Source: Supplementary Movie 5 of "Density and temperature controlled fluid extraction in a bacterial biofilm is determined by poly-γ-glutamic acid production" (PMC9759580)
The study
The authors place a 3 µl drop of Bacillus subtilis suspension on MSgg agar, a biofilm-promoting minimal medium, let it dry, and film the first hours of colony biofilm growth. They compare the wild-type isolate NCIB 3610 with mutants lacking matrix components or other products, and vary temperature and starting cell density.

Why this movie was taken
It is one of two annotated movies of the basic description of early growth. The strain is not printed in the frames seen; from the text it is most likely wild-type NCIB 3610 at 38 °C. Single-panel greyscale brightfield, no fluorescent marker, taken from below through about 4 mm of agar, so the underside of the colony is seen. Part of the colony is in view, with bare agar outside it. Drying leaves a dense ring of cells at the colony edge (the 'coffee ring') and a sparser interior. The printed clock runs from 40 to 430 min; many frames are repeats, and explanatory labels may appear. Scale bar 500 µm.

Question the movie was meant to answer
How do the edge and the interior of the colony change in appearance and position over the first hours, where and when?

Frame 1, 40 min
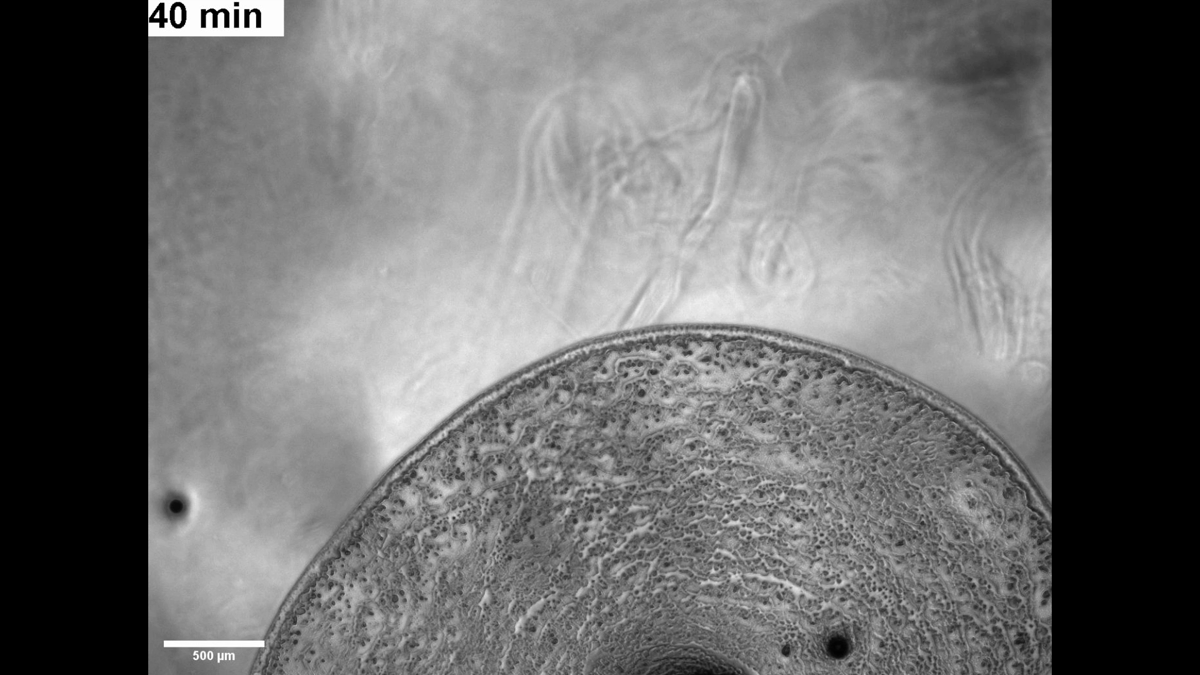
Bacillus subtilis is settling onto MSGG agar here as a founding population, probably the wild-type NCIB 3610. On this medium the cells feed on glycerol and glutamate drawn from the agar. In other work, after a lag they divide, many remain joined as chains, and subsets switch on the genes for exopolysaccharide and TasA fibres, the matrix that binds them into a biofilm. The cells also secrete surfactin and matrix that can help a colony spread by lowering surface tension and drawing water from the agar. The movie asks when growth fills the interior, and when and how the edge starts to move outward.

At 40 min the population still carries the pattern left by drying. Evaporation carried cells to the pinned rim of the drop, where they form a narrow, smooth coffee ring, roughly 100 µm wide, against bare agar. Inside it, cells lie in small dark clusters and a branching network with paler gaps, so the interior is not yet a continuous layer; a denser patch sits near the centre. Contrast comes from scattering and refraction, so darkness is only a rough guide to cell density. The cells are probably still in lag or early division, but a single frame cannot show growth.

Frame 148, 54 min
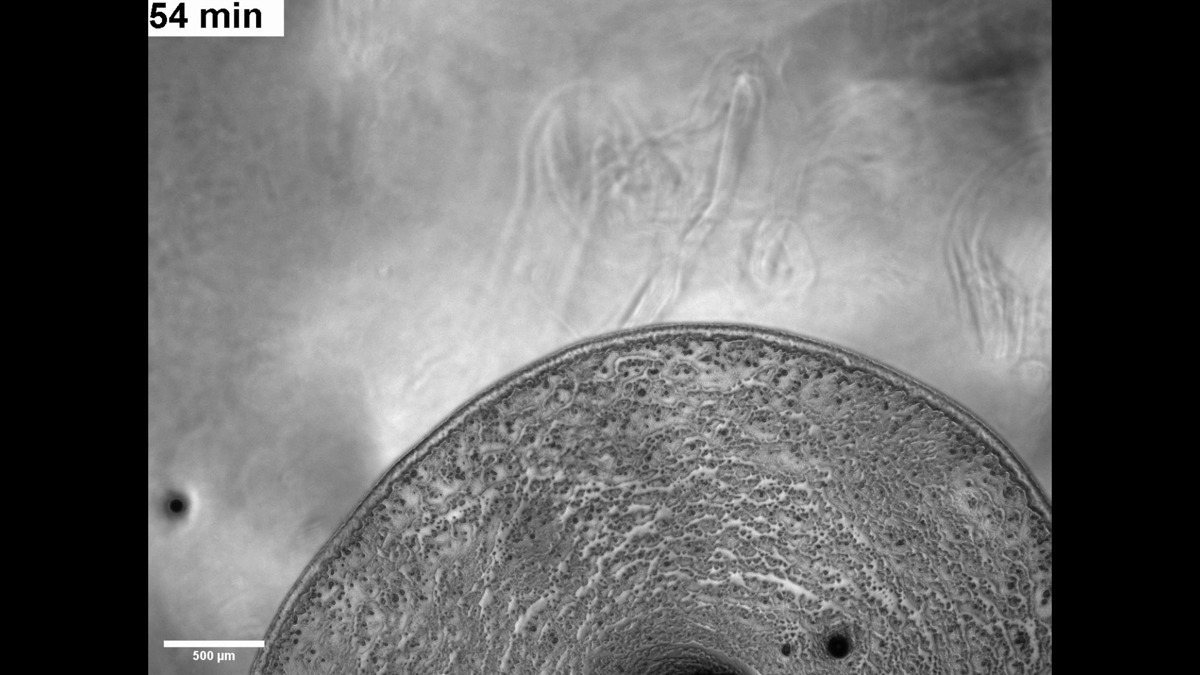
The interior of the population is reorganising while its rim stays pinned. Over these 14 min the pale gaps between cell clusters widen and join into brighter, smoother arcs, most clearly in the inner half of the colony and roughly concentric with its centre. Most dark clusters keep their positions, so the cells are not migrating in bulk. Bare agar features outside the colony look unchanged, which argues against a focus shift.

Less than one generation has probably passed, so division alone is unlikely to explain these arcs. More likely, a thin liquid film is thickening or merging between clusters as the cells and their products draw water from the agar, its curved surface bending light like a lens. Early growth raising parts of the layer, or slow rewetting of the dried deposit, could contribute; brightfield cannot separate these.

The coffee ring remains narrow and smooth, with no clear outward advance, so the first visible change belongs to the interior, not the edge.

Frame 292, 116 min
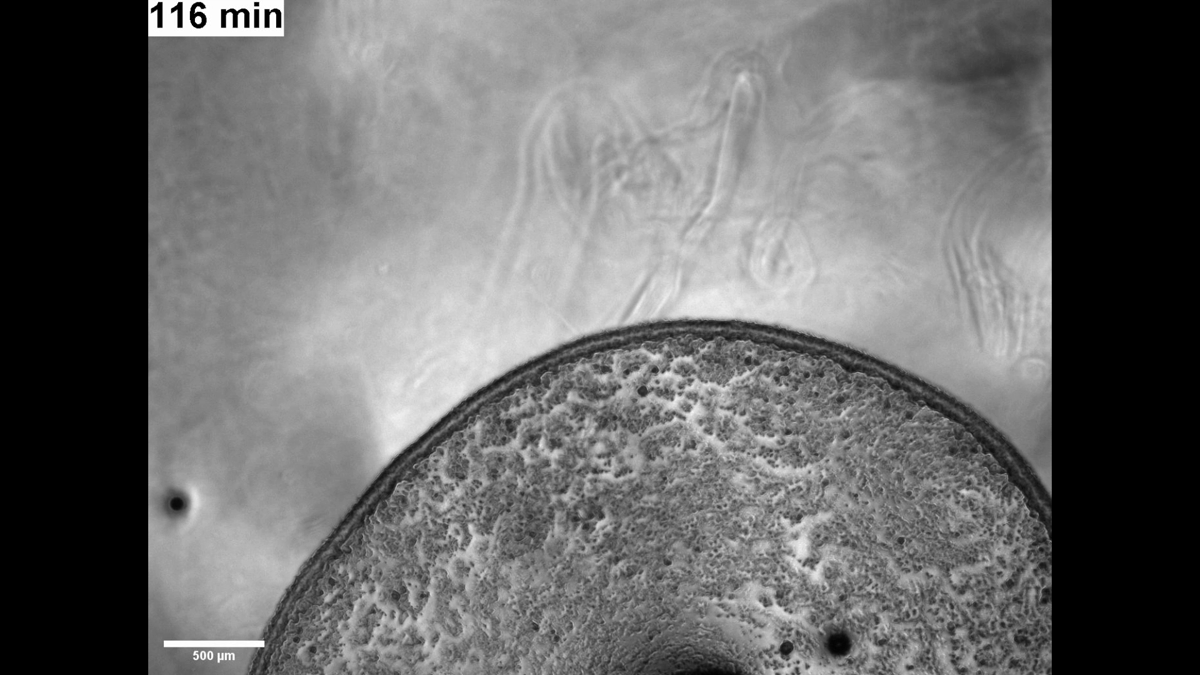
The founding cells are now building a more continuous layer, and growth is beginning to show at the rim. The smooth pale areas between clusters keep widening and merging until about 86-96 min. Near the centre they are then replaced by a fine-grained texture, which extends outward until pale patches remain mostly in the outer interior and a few pockets. Division over one or two generations probably supplies cells to these gaps. If the gaps are liquid-filled, the film could also let motile cells or loosened chains disperse into them, though individual cells are not resolved and a flattening film surface would also erase the pale contrast.

From about 86 min the coffee ring darkens and broadens, losing much of its pale midline. Its crowded cells are probably piling into a thicker band, scattering more light. Its outer boundary shifts by only about 20 µm and looks slightly fuzzier, so thickening dominates here and sustained outward expansion is not yet established.

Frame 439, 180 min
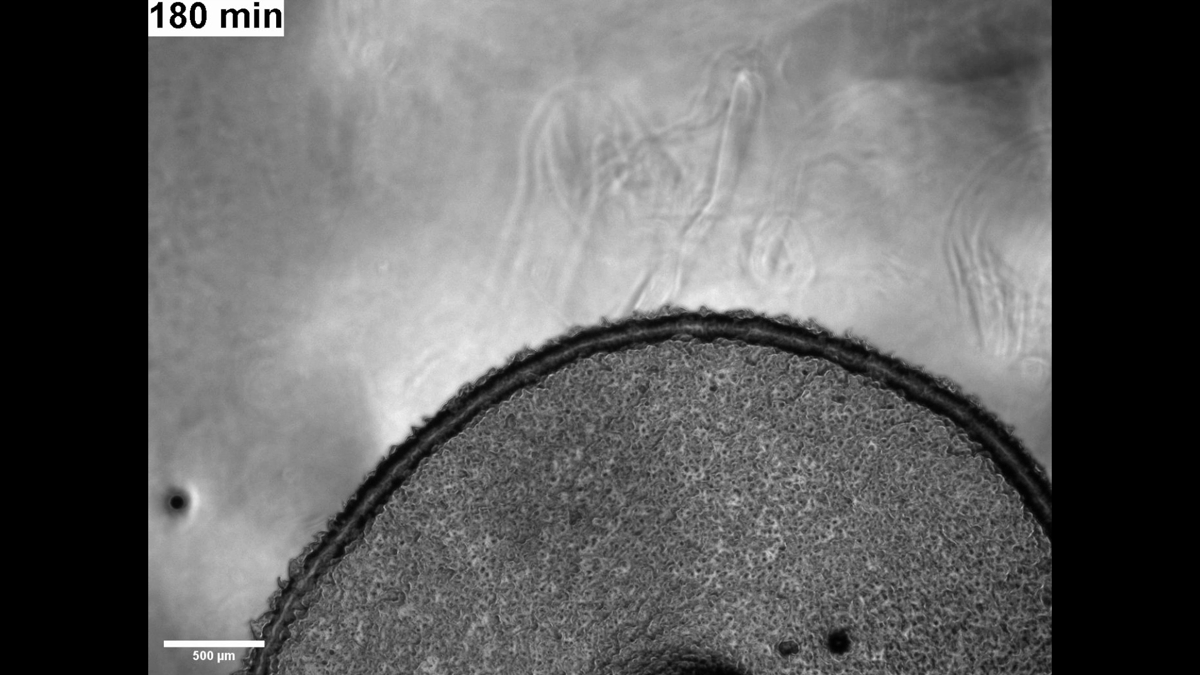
The colony's interior closes into a near-continuous cell layer, and its rim begins to expand. The last pale gaps, mostly in the outer interior, shrink to scattered remnants by about 148-158 min, leaving a fine, even mesh that then changes little. Many coarse clusters lose their outlines rather than simply enlarging. This suggests that cells or chains spread into the gaps while division, perhaps one or two generations, supplied new cells. A levelling liquid film could also contribute to the evenness.

At the rim, the outer margin roughens from about 138 min and by 180 min bears small, irregular projections along the visible arc. The margin has advanced roughly 50 µm, while the crowded band behind it darkens, probably as cells stack into a thicker deposit. In other *B. subtilis* colonies, growing chains buckle and loop outward at the edge; that probably happens here, though chains are not resolved. A smooth front would be expected if fluid spreading alone drove the advance, so the ragged margin favours growth pushing outward.

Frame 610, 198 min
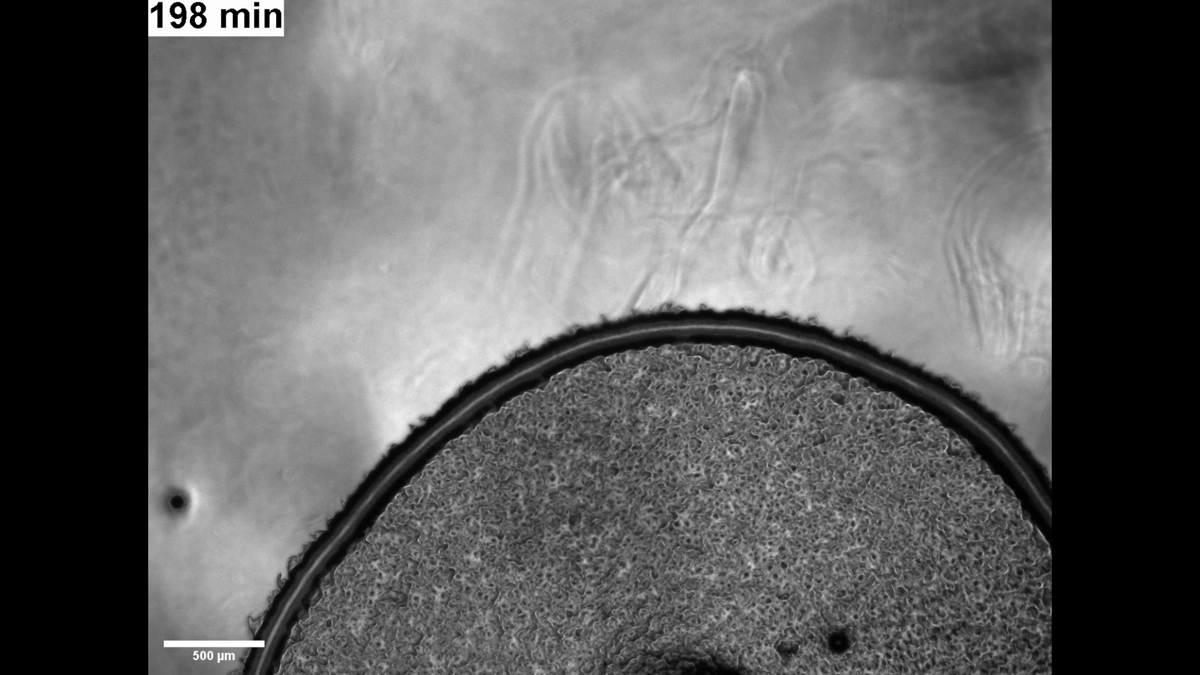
The crowded cells and their surrounding fluid at the rim form a smooth, raised ridge, while the outward front almost stalls. By 192 min the mottled band has become two even dark flanks around a sharp pale midline, which is clearer still at 198 min. A rounded surface would bend light this way, acting as a cylindrical lens, so the midline probably marks the ridge crest rather than a gap between cells.

The band broadens by only about 20 µm, shared between its two sides, to roughly 215 µm, and the margin slows from about 1 to about 0.3 µm per minute. Its smoothing within 12 min, probably less than one generation, suggests that cell piling alone is not enough. Water drawn from the agar by matrix or other solutes probably swells the crowded rim and rounds its surface; surfactin could help wetting. The study's annotated copy of this movie gives the same reading, describing the ring as turning glossy while fluid enters it. Many projections now look partly engulfed, though their tips still protrude, consistent with growth and fluid acting together.

The interior keeps its continuous mesh, with slight local coarsening, so the main change is now at the rim.

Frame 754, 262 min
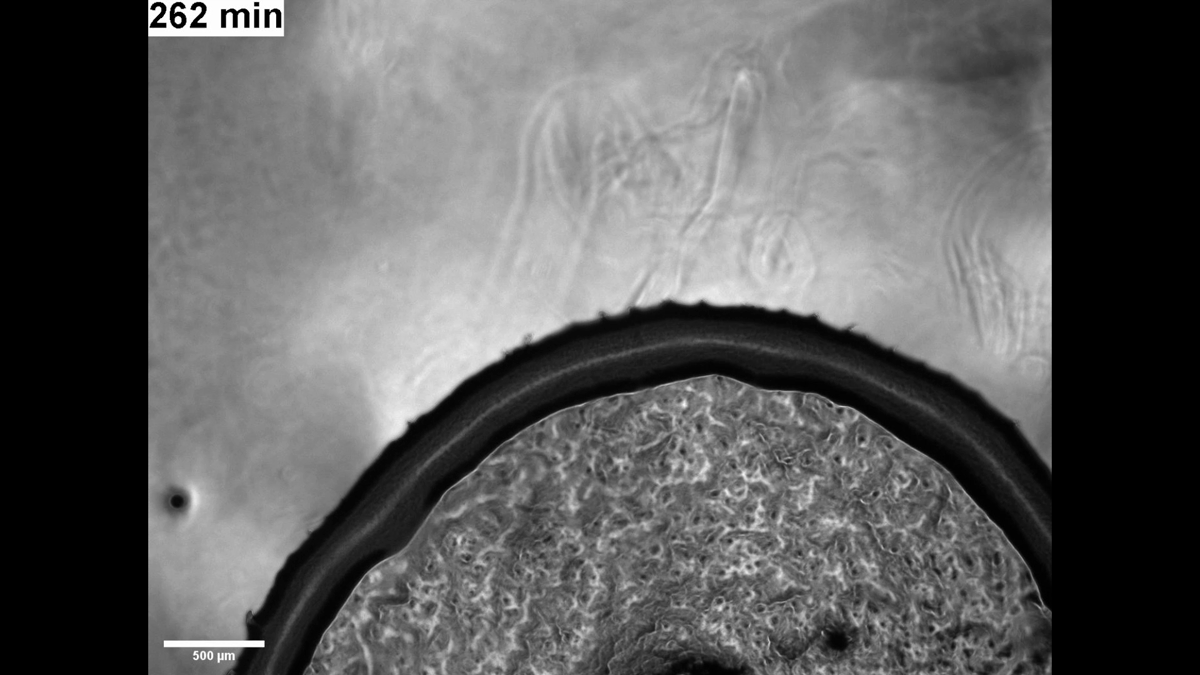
The rim swells into a much wider ridge, taking over the outer interior while its outward front barely moves. The ridge roughly doubles, from about 215 to 440 µm, at a fairly steady pace: its inner edge advances about 3.4 µm per minute, against only about 20 µm outward in the whole interval. The pale crest also shifts inward, staying near mid-ridge, as expected for a rounded, lens-like surface.

If its profile kept its shape, doubling the width would roughly quadruple its cross-section, so growth alone would need about two generations in 64 min. Water drawn from the agar by matrix and other solutes therefore probably helps, and the study's annotated copy of the movie labels this as fluid propagating inward. The outer edge seems pinned, while the inner edge spreads over already wetted cells. That inner edge becomes a smooth, wavy line, and many outer projections are engulfed. The dark flanks reflect surface slope as well as cell density.

From about 220 min the interior mesh coarsens into longer strands and smoother patches, earliest near the ridge. Chains may be lengthening and bundling, or the film thickening; individual cells are not resolved.

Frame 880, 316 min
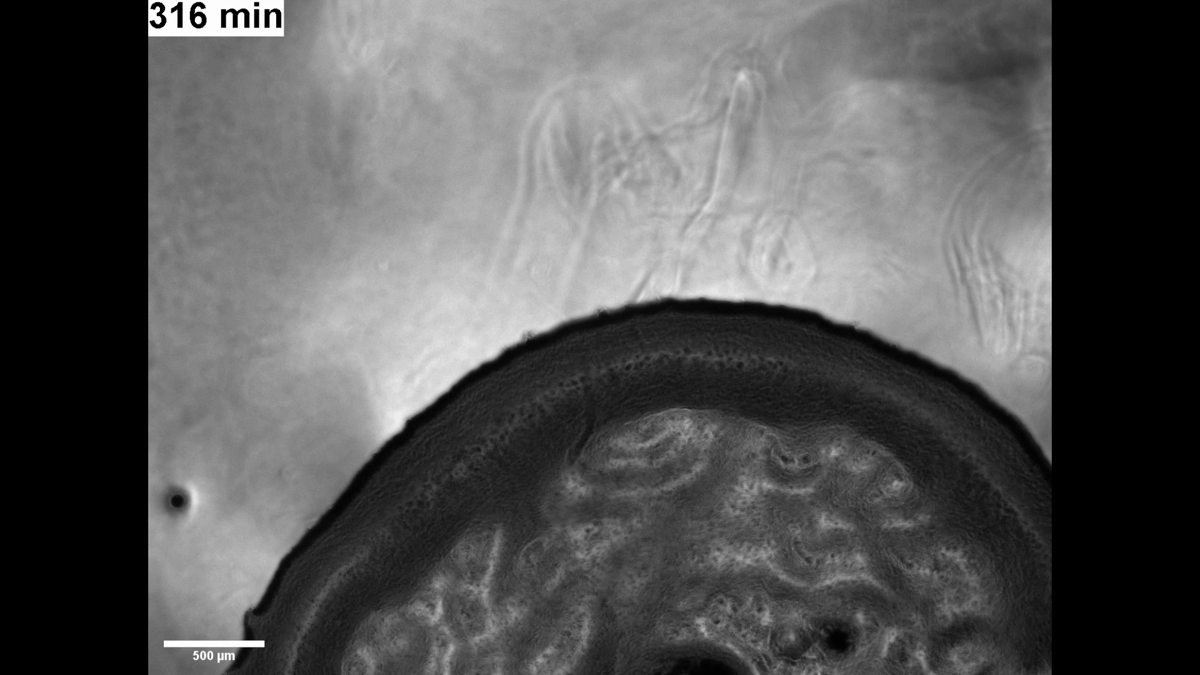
The fluid-filled rim keeps spreading inward, its cells are probably swimming in it, and its sharp border with the interior dissolves. The ridge widens from about 440 to 600 µm or more at the top of the arc, its inner edge still moving about 3 µm per minute, while the outer front advances only about 25 µm. Until about 288 min the inner boundary is a sharp line. That line then blurs and disappears, first along one flank by 298-308 min and along much of the visible arc by 316 min. The ridge's dark flanks also fade, as expected if its slopes flatten. The rim's fluid may be joining the interior film, or the thickening interior may be holding it back, as the study's annotated copy of this movie proposes; loss of the border alone cannot decide.

From about 270 min the ridge's fine texture reshuffles between images 2 min apart far more than the interior mesh does, as expected if cells move freely in its fluid. The annotated copy labels this band as a region of motile cells, and a companion velocity map of a colony edge shows swirling motion of several micrometres per second behind a still outer margin. Two-minute sampling does not resolve swimming here.

The interior mesh coarsens inward from the ridge, its fine strands joining into broad, smooth swells. This favours a deepening, levelling film over the chain bundling I suggested earlier. Matrix and other solutes probably keep drawing in water while cells divide, though brightfield cannot apportion the two.

From about 288-298 min the ridge crest breaks into a row of dark spots, possibly cell aggregates or small surface dimples. The outer margin grows smoother, with most remaining projections engulfed.

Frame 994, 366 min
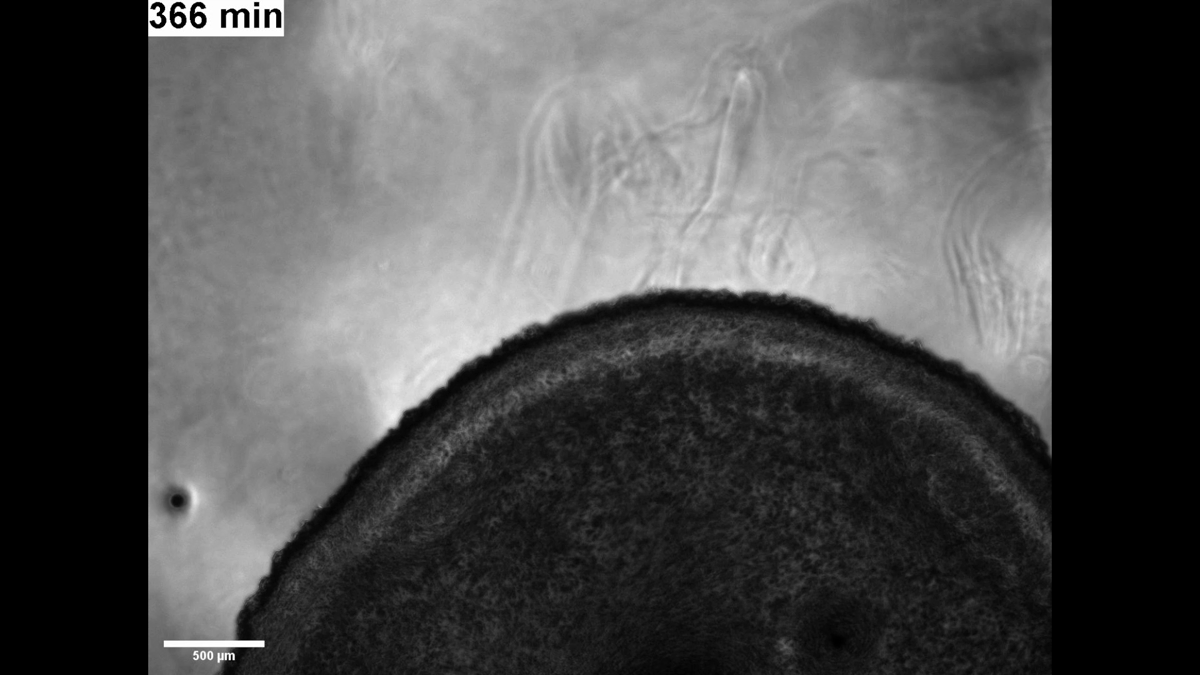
The cells of the former fluid rim probably stop moving, and the colony's edge starts to expand again. From about 320 min the rim's texture, which had been reshuffling between successive images, becomes steadily more persistent, and by 366 min it keeps its pattern almost as well as the interior does. This fits motile cells settling into a fixed, matrix-bound layer. The study's annotated copy of the movie marks a front of motility arrest spreading inward from the rim from about 360 min. In other work, cells that switch on exopolysaccharide genes also make EpsE, which acts as a clutch on the flagellum (PMC3000366); that link is a guess here.

Between 316 and about 350 min the interior's smooth swells fade as the film levels, and the ridge's inner border is lost. The old crest survives as a boundary between a paler outer band and a darker interior. The colony darkens throughout, probably because dividing cells scatter more light. From about 332 min the dark spots on the crest spread inward as a broad mottle that increasingly holds its pattern, which favours cell clusters over surface dimples.

The margin advances about 50 µm, slowly at first (under 1 µm per minute) and then faster. It stays smooth until about 345 min and then becomes finely scalloped, which again suggests chains pushing outward beyond the fluid edge. Behind it, the pale outer band brightens from about 350 min, probably marking a thinner layer or a newly curved surface. Its jump at about 358-360 min need not be a sudden event, since the margin also takes a triple-sized step there and the recording probably skips a few minutes.

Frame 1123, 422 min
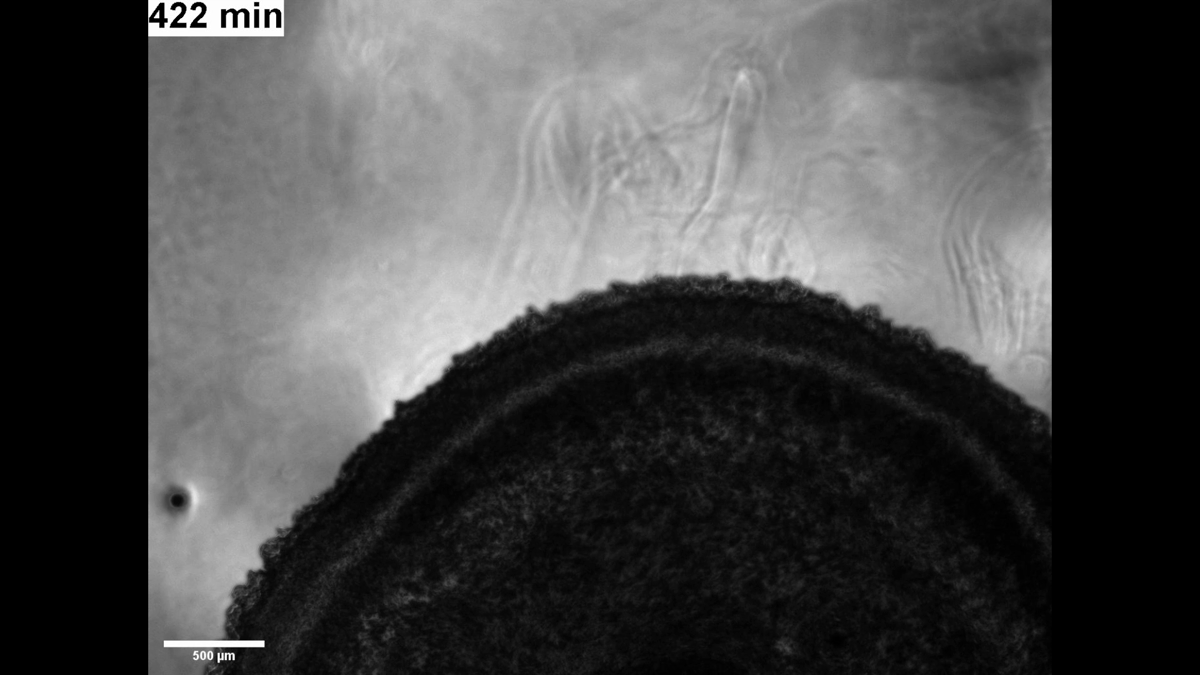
The colony's edge is now in sustained expansion, led by a new fringe of cells rather than by the swollen fluid ridge, while the layer behind it settles into a fixed pattern. The margin advances roughly 65-80 µm in 56 min, fairly steadily along the visible arc, and its fine scallops grow into coarser lobes. By about 384-394 min a paler, textured fringe lies outside the dark former margin, so it is probably thinner than the colony behind it. Its knotted, looped texture fits matrix-bound chains that lengthen, buckle and push outward, though chains are not resolved. Fluid and surfactin may still ease the spreading.

Behind the fringe, the layer keeps darkening, probably through continued division and thickening, and the pale ring narrows but barely moves. A second, mottled pale band appears inside it on the flanks by about 372 min and along the whole arc by 384 min. It shifts about 150 µm toward the centre, while the dark line on its inner side travels inward at roughly 5-6 µm per minute. The fine texture largely keeps its place for 16 min or more as the brightness passes over it, so the cells are not travelling with the band. A change of state is spreading through a stationary layer, such as cells stopping or matrix and thickness changing. The study's annotated copy shades a motility arrest front sweeping inward over these minutes; its outline is schematic and does not coincide exactly with this band, so their identity is only probable.

